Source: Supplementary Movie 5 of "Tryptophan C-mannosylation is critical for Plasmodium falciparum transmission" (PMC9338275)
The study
The authors delete DPY19, an enzyme that attaches mannose to tryptophan in certain adhesive proteins, from the human malaria parasite Plasmodium falciparum (strain NF54). They compare mutant and parental parasites through the life cycle, including gametogenesis, when gametocytes inside human red blood cells are activated to form gametes.

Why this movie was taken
It is one of a set of live 3D lattice light-sheet recordings of gametocytes after activation in ookinete medium, imaged at 23 °C. This one follows a male gametocyte (microgametocyte) of the ΔDPY19 line, clone c2. Cyan: membranes (Di-4-ANEPPDHQ). Orange: tubulin (SPY650-tubulin). After a title card, 3D renderings are shown; in the last frame the membrane channel is on the left and tubulin on the right. Acquisition was stated as one volume per second. A small clock is printed below the panels, hard to read but about 17 to 18 min in the last frame. Box grid spacing is not stated.

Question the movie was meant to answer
How do the parasite's microtubules, its shape and the surrounding red cell membrane change after activation, and when?

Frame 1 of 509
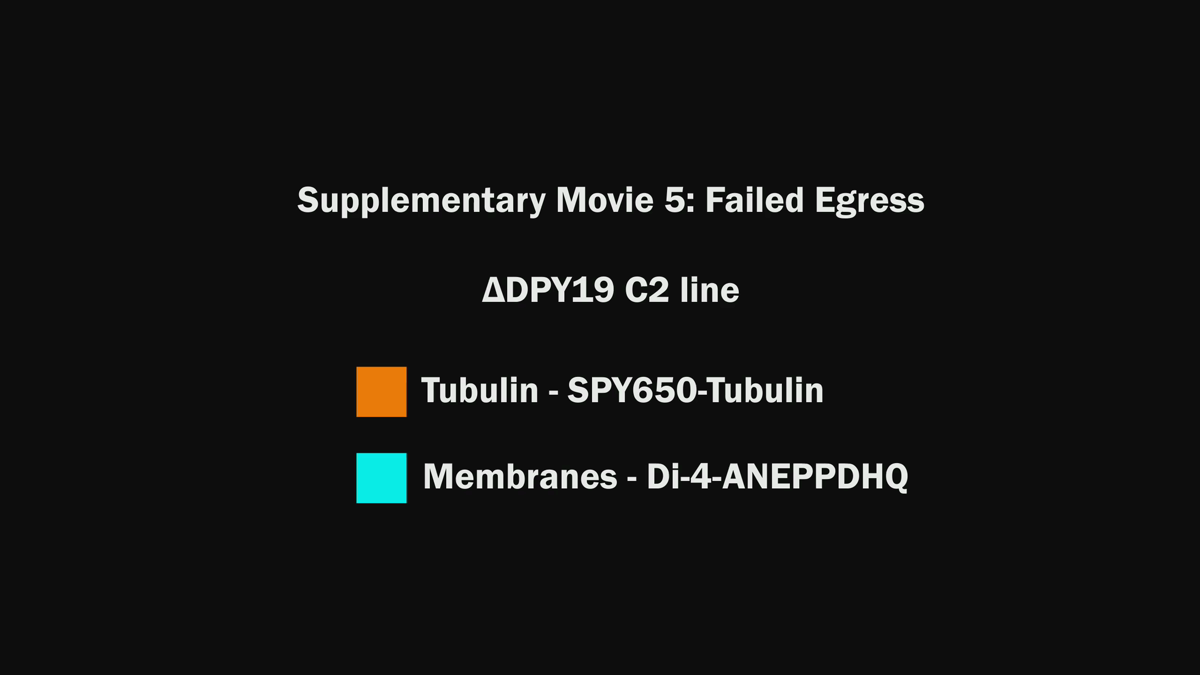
The system is a mature *P. falciparum* male gametocyte enclosed by its own plasma membrane, a parasitophorous vacuole membrane and the host red cell membrane. From other work, the resting cell is crescent-shaped, braced by an inner membrane complex and subpellicular microtubules. Cooling and xanthurenic acid, cues of the mosquito midgut, trigger cGMP and calcium signalling. The cell then dismantles this cortex and rounds up, replicates its genome three times and builds eight axonemes in its cytoplasm. The vacuole membrane normally breaks first, and the rounded parasite leaves through a pore in the red cell within minutes, while its axonemes are still growing; the microgametes swim out later, at about 15 minutes (PMC8853644). Egress of the male and exflagellation are therefore two separate steps.

DPY19 adds mannose to tryptophans in thrombospondin repeats, probably helping these domains fold or stay stable. One likely client is MTRAP, whose repeat carries the target motif (PMC6939167) and which gametes need for egress (PMC5104695). The mutant therefore tests whether losing this modification blocks microtubule remodelling, rounding or membrane rupture. SPY650-tubulin reports microtubules, and Di-4-ANEPPDHQ reports membranes, though it may not separate closely apposed ones.

This frame is only a title card, so the parasite's shape, microtubules and host membrane cannot yet be judged. The authors call the outcome "Failed Egress", but which step fails must come from the recording.

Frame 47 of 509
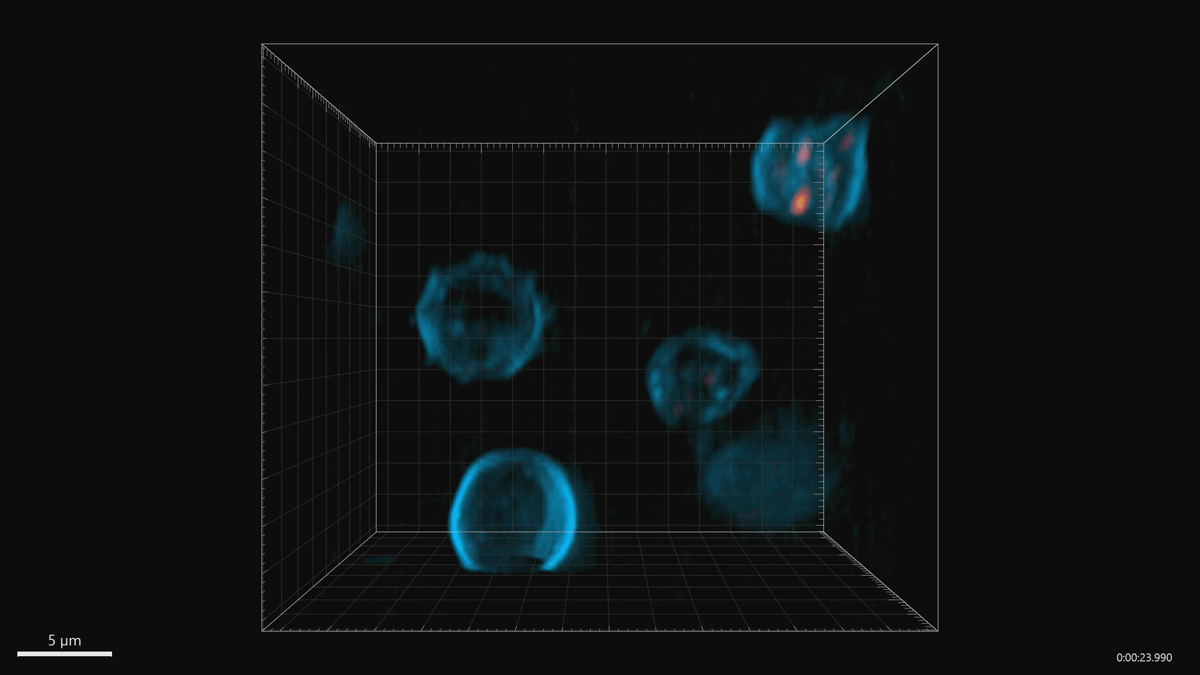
Microtubules are concentrated in only two of the cells, which marks them as the likely parasite-carrying ones. Mature human red cells normally lack microtubules, so the spiky cell and the smooth, strongly outlined cell, each with little membrane signal inside and no clear tubulin, are probably uninfected. The spikes look like an echinocyte response to medium or handling rather than parasite activity.

The central cell contains patchy internal membrane and a few weak tubulin spots. The cell at the volume's edge has brighter, short tubulin foci but is cut off, so its full shape is unknown. Neither shows a crescent-long microtubule array or axoneme coils. That would fit a gametocyte whose cortical microtubules have gone and whose axonemes are still short, though a tilted or clipped cell could look similar.

The clock reads 24 seconds, possibly counted from the start of recording rather than activation. This first view is therefore a baseline: which cell is the male, and whether its vacuole membrane is intact, remain unresolved.

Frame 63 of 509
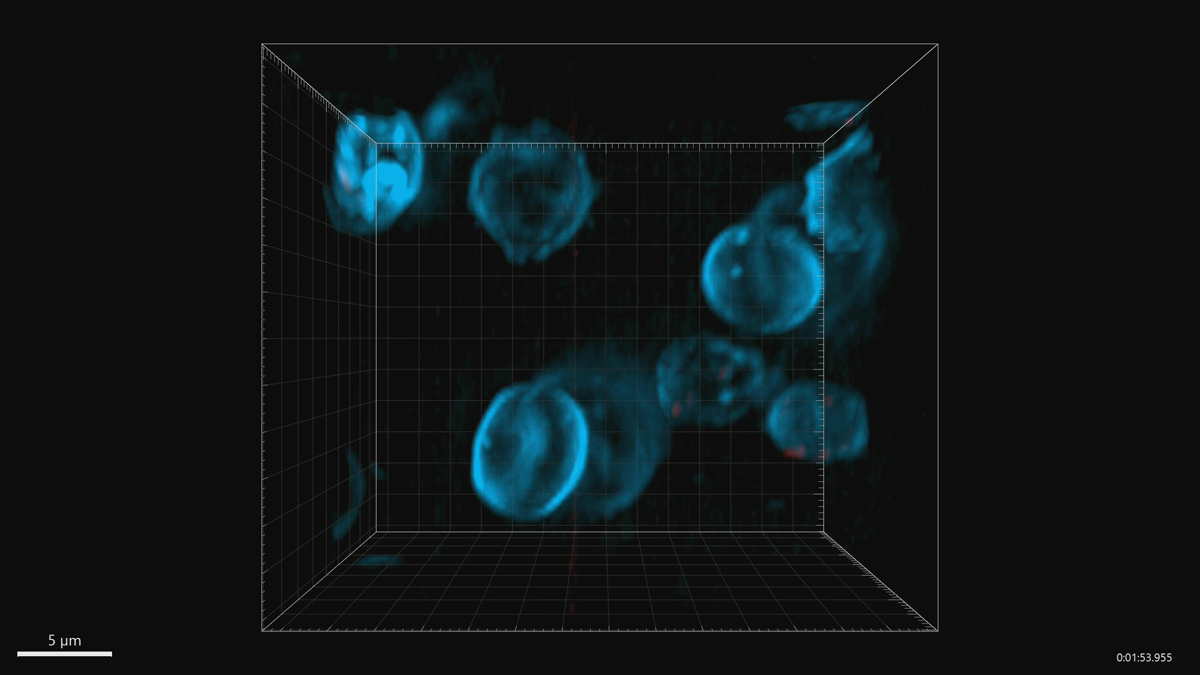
The gametocytes show no clear step towards gamete formation over these 90 seconds; most of the change comes from cells settling and drifting through the suspension. The central cell stays nearly in place, keeping its patchy internal membrane and faint tubulin spots, with no long microtubule bundle or coil. A smooth, rounded red cell overlaps it in projection and then moves clear, so the apparent large envelope was neither a swelling host cell nor a lifting membrane.

The cell with the brightest tubulin foci drifts out of the volume, so the loss of its signal does not mean that its microtubules depolymerised. Correcting the earlier count, a third tubulin-positive cell, previously a haze beside the central one, has settled there with weak spots along its edge, making it another candidate parasite.

The strongly outlined cell tilts and shows its concave faces, supporting an uninfected discocyte, while the spiky cell stays spiky. Either remaining candidate could be the male before substantial axoneme assembly, but dim tubulin could also mean a female.

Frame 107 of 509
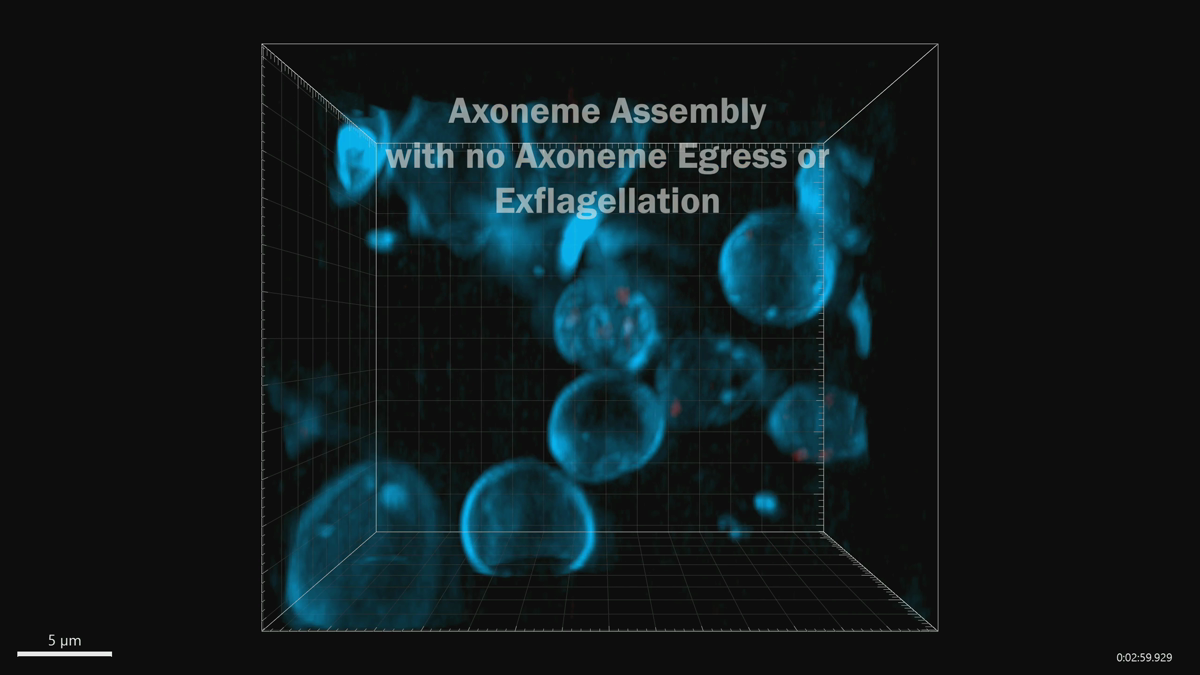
The male is now identifiable as a cell that drifts in from about 2:00 and settles by 2:24, and the authors outline it. This corrects my earlier shortlist, since neither of the candidates I was following is the cell they mark. While still settling, and partly blurred, it is oval, about 6 by 5 µm; by 2:24 it is nearly round and a little over 5 µm across. The end of rounding may therefore have been caught, although tilting as it lands would look the same, and no crescent stage was seen.

Several separate tubulin foci lie inside the male, with no cortical bundle or long coil. By 3:00 one focus near its edge is more distinct, and its scattered membrane puncta look more like short curved profiles. Those foci are probably spindle poles or early axonemes growing from basal bodies, and the curved membranes could belong to the nuclear envelope or ER. Rotation over the last 24 seconds could produce the same difference.

No wider host envelope is visible around the male. A small bright membrane patch on its flank, facing two neighbours, could be folded host membrane or a contact zone, and no rupture is seen. The caption's axoneme assembly without egress is the authors' claim, not yet shown here.

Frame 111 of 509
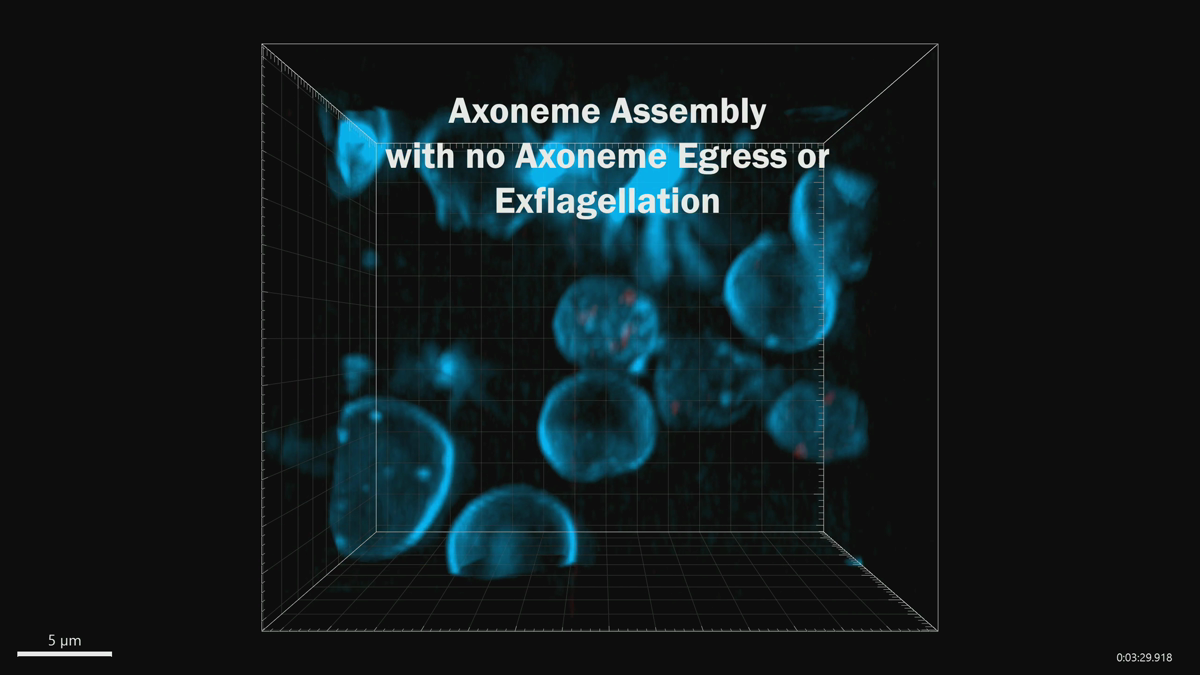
The male's microtubules are probably beginning to lengthen. Over these 30 seconds its tubulin changes from compact foci to short streaks, most clearly between 3:12 and 3:30, when signal on the side facing its neighbour becomes an oblique rod of roughly 1 µm. The focus near the edge holds its position, so whole-cell rotation, which I raised earlier, is a weaker explanation, although a small tilt remains possible.

In *P. berghei*, axonemes grow from basal bodies at around a micrometre or more per minute, so a gain this small would fit early axonemes. Mitotic spindles are similar in length and could look the same, and one dim streak does not settle it.

The bright membrane spots inside the male also become less distinct, perhaps because internal membranes shift as its nucleus and cytoplasm reorganise. The cell stays round and about the same size, with no visible gap or shed membrane, so neither egress nor its failure can be judged yet.

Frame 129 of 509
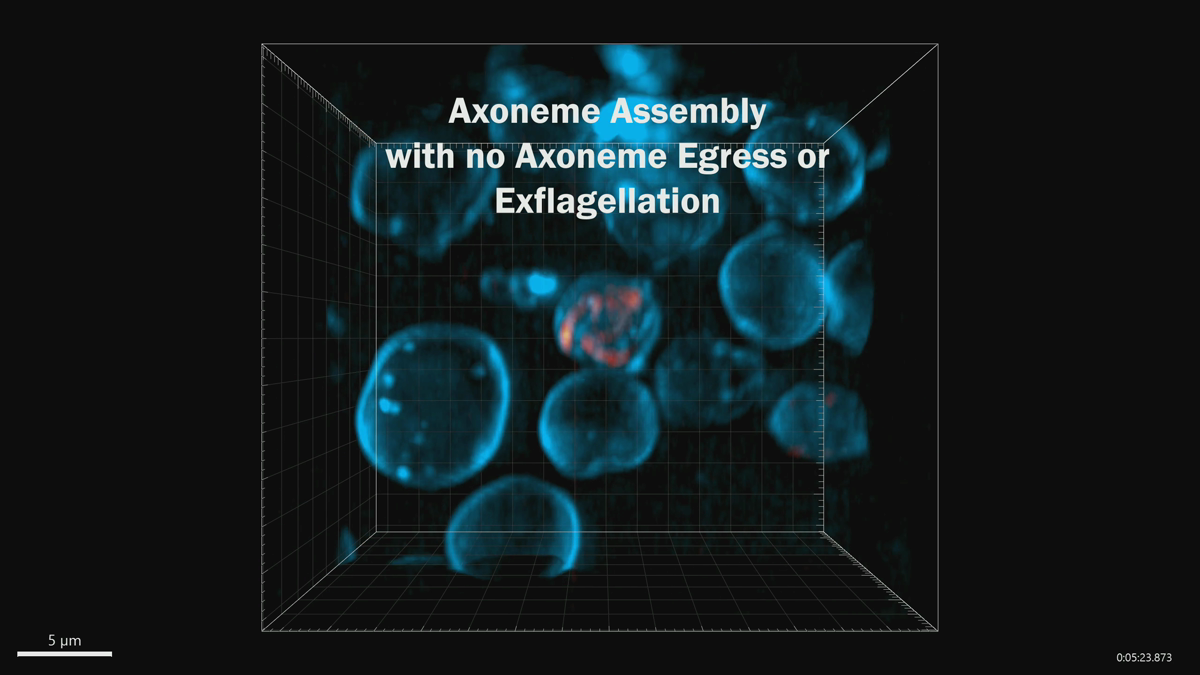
The male is now rapidly building microtubules, and axoneme assembly has become much the best explanation. Its tubulin foci change little until about 4:05, then thicken and join from 4:30. By 5:24 they form bright bands, some about 3 µm long, curving beneath the cell surface. Gaining roughly 2 µm in two minutes matches the *P. berghei* rate, although overlapping bundles make single lengths uncertain. Spindles may still contribute, but would not readily produce such long peripheral arcs. Axonemes that outgrow a 5 µm sphere must bend along its inside, which probably explains this layout.

SPY650-tubulin stays dim in neighbouring cells, arguing against a general rise in staining. Losing DPY19 therefore does not prevent this male from starting extensive microtubule polymerisation.

The male stays round, with no visible rupture or protruding flagellum. The bright membrane body with a loop beside it drifted in from elsewhere, so it is not membrane shed during egress.

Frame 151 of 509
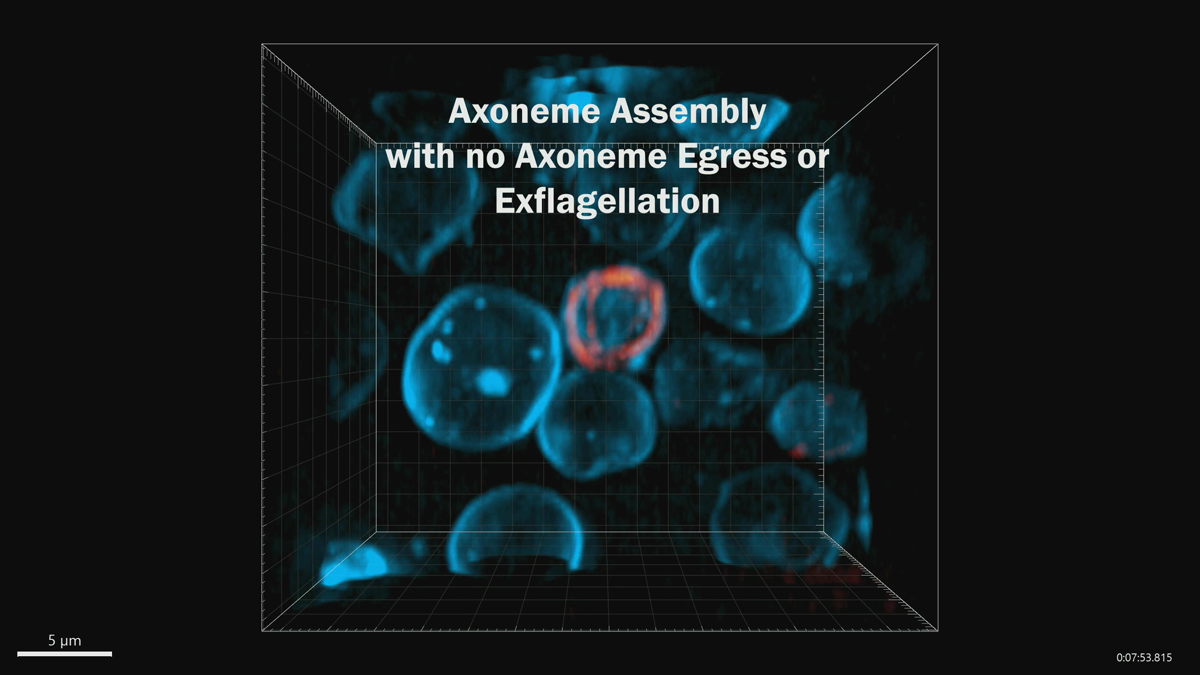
The male's axonemes have probably grown long enough to coil right around the inside of the cell. Tubulin arcs reorganise only modestly until about 6:12. They extend and join most clearly between 6:36 and 7:06, then brighten into a nearly closed ring by 7:54, with a second strand running inside it. The ring is about 5 µm across, giving a path of roughly 15 µm, close to a *P. falciparum* microgamete's length. Several overlapping axonemes could complete it, however, so it does not measure one. Some tilting may also have brought the coils into this ring-like view.

The centre has lost most tubulin signal but keeps membrane signal, perhaps because the nucleus occupies it while stiff axonemes press outward. The membrane-lined space once visible beside the coils has narrowed; it may be residual host cytoplasm or vacuole.

The coils remain inside a round cell of similar size, without a protruding flagellum or visible rupture. Without DPY19, this male therefore still builds extensive axoneme-like arrays; whether egress fails needs later times.

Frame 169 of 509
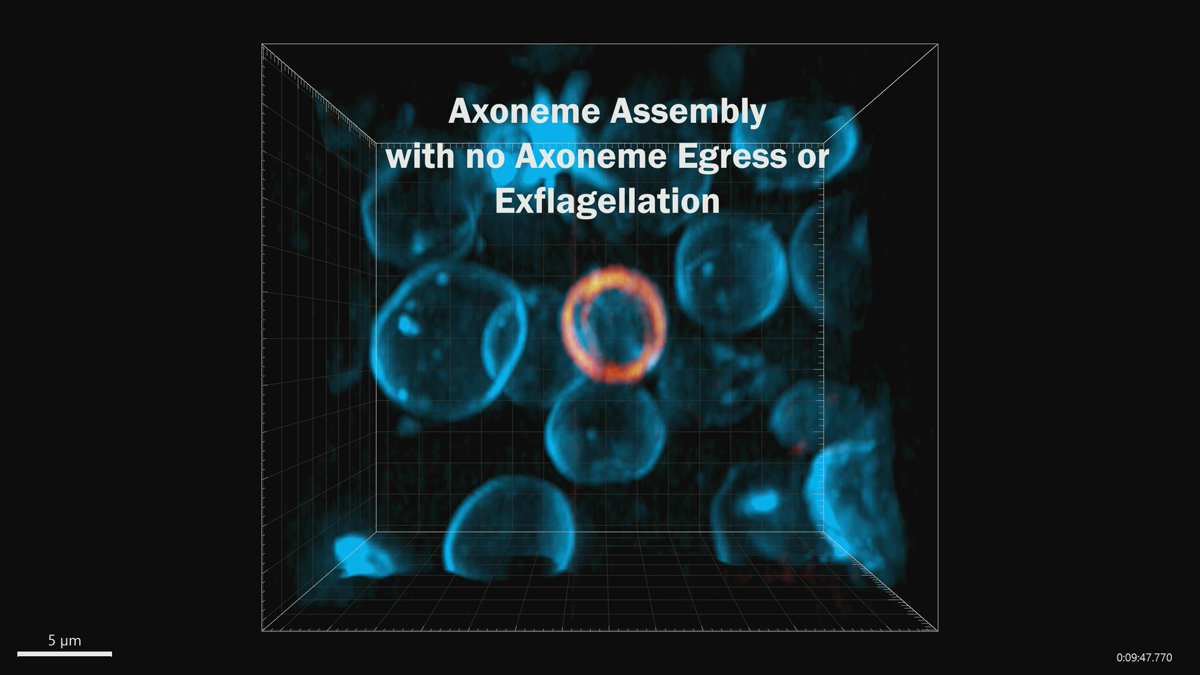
The male is filling out its axoneme coil. Between 7:54 and about 9:12 the tubulin ring closes its remaining gaps and becomes thicker and brighter, while the separate strand inside it stays visible. By 9:48 that strand lies almost against the ring. Polymerisation shows no sign of stopping: displayed tubulin rises by roughly two-thirds over the interval, right up to its end. Continued growth, with several axonemes stacking side by side beneath the surface, would explain this. Continued dye binding could add brightness, and slight tilting could align the strands, so intensity does not measure polymer.

The male's angular outline becomes smooth, and the coil widens slightly, to roughly 5.5 by 6 µm. Stiff axonemes straining outward could cause this, though tilt could too. The central membrane signal persists, consistent with a nucleus enclosed by the coil.

No flagellum or gap appears. The large neighbour separates by drifting, so it does not represent a host membrane being shed. With time since activation uncertain, confinement at 9:48 could still be normal; axoneme beating cannot be resolved.

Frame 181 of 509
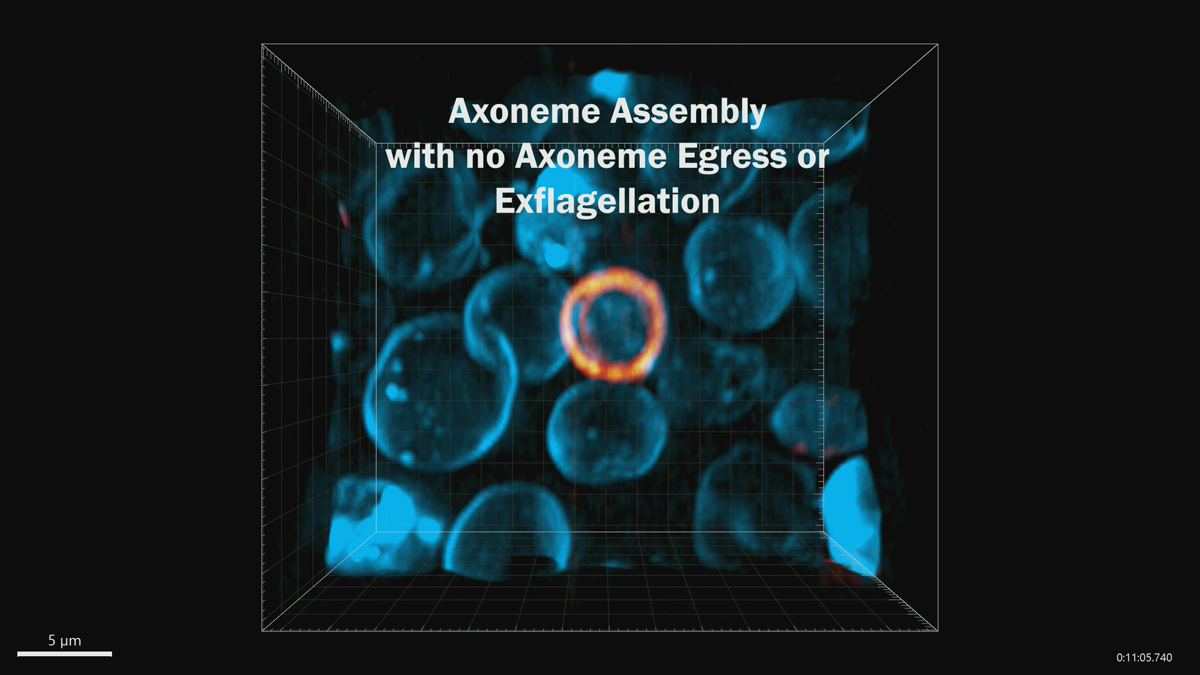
The male's axoneme coil has reached its final size but is still gaining tubulin. From 9:48 to 11:06 the ring keeps nearly the same diameter and position, while displayed tubulin rises by close to a fifth. Weak tubulin spots in other cells do not brighten, so this is not a general gain in staining. Axonemes lengthening along, or packing into, an already filled ring would add signal without widening it, although slow dye binding to finished axonemes could do so too. The inner strand stays distinct along one side, so its earlier approach to the ring is better read as a small tilt than as lasting bundling.

The coil shows no large unwinding or shift, and the cell is not visibly jolted, as vigorous exflagellation would be expected to do. Weak or rapid beating could still escape this sampling. No flagellum emerges and no membrane gap is visible, but an intact host membrane cannot be confirmed. The neighbour appearing beside the male is uncovered as a larger cell drifts away; it is not shed host membrane. Assembly without egress is now the observed state, though delay remains possible.

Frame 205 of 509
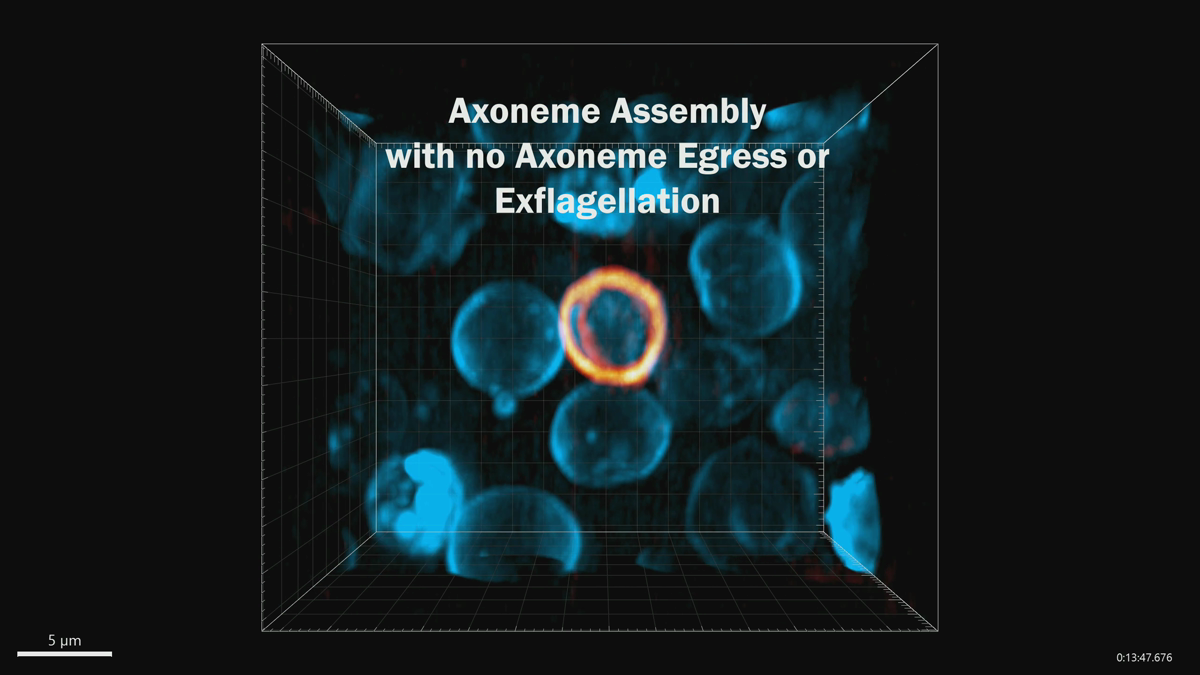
The male stays enclosed while its axoneme coil keeps thickening in place. From 11:06 to 13:48 the tubulin ring stays near 5.5 by 6 µm with its inner strand still separate along the same side, but displayed tubulin rises by roughly a quarter and the ring wall broadens. Continued packing or growth of axonemes is likely, with slow dye binding as the alternative. Nothing disassembles or unwinds, so an axoneme assembly defect looks unlikely to explain the block.

The coil is also remarkably still: it shifts by less than 0.1 µm between samples six seconds apart, and its close neighbours are not shaken. In other studies, males lacking MTRAP stay trapped inside the vacuole and red cell membranes yet form motile axoneme bundles (PMC5104695). Confinement alone therefore need not stop beating, and this stillness is not what loss of MTRAP would predict. Dynein activation may have failed, or beating may be too small or regular to see. This movie cannot show which membrane holds here.

The bright membrane overlapping the male near 11:36 is a passing body, and the small bleb belongs to the adjacent red cell. Faint tubulin loops elsewhere drift through separately; their origin is unclear.

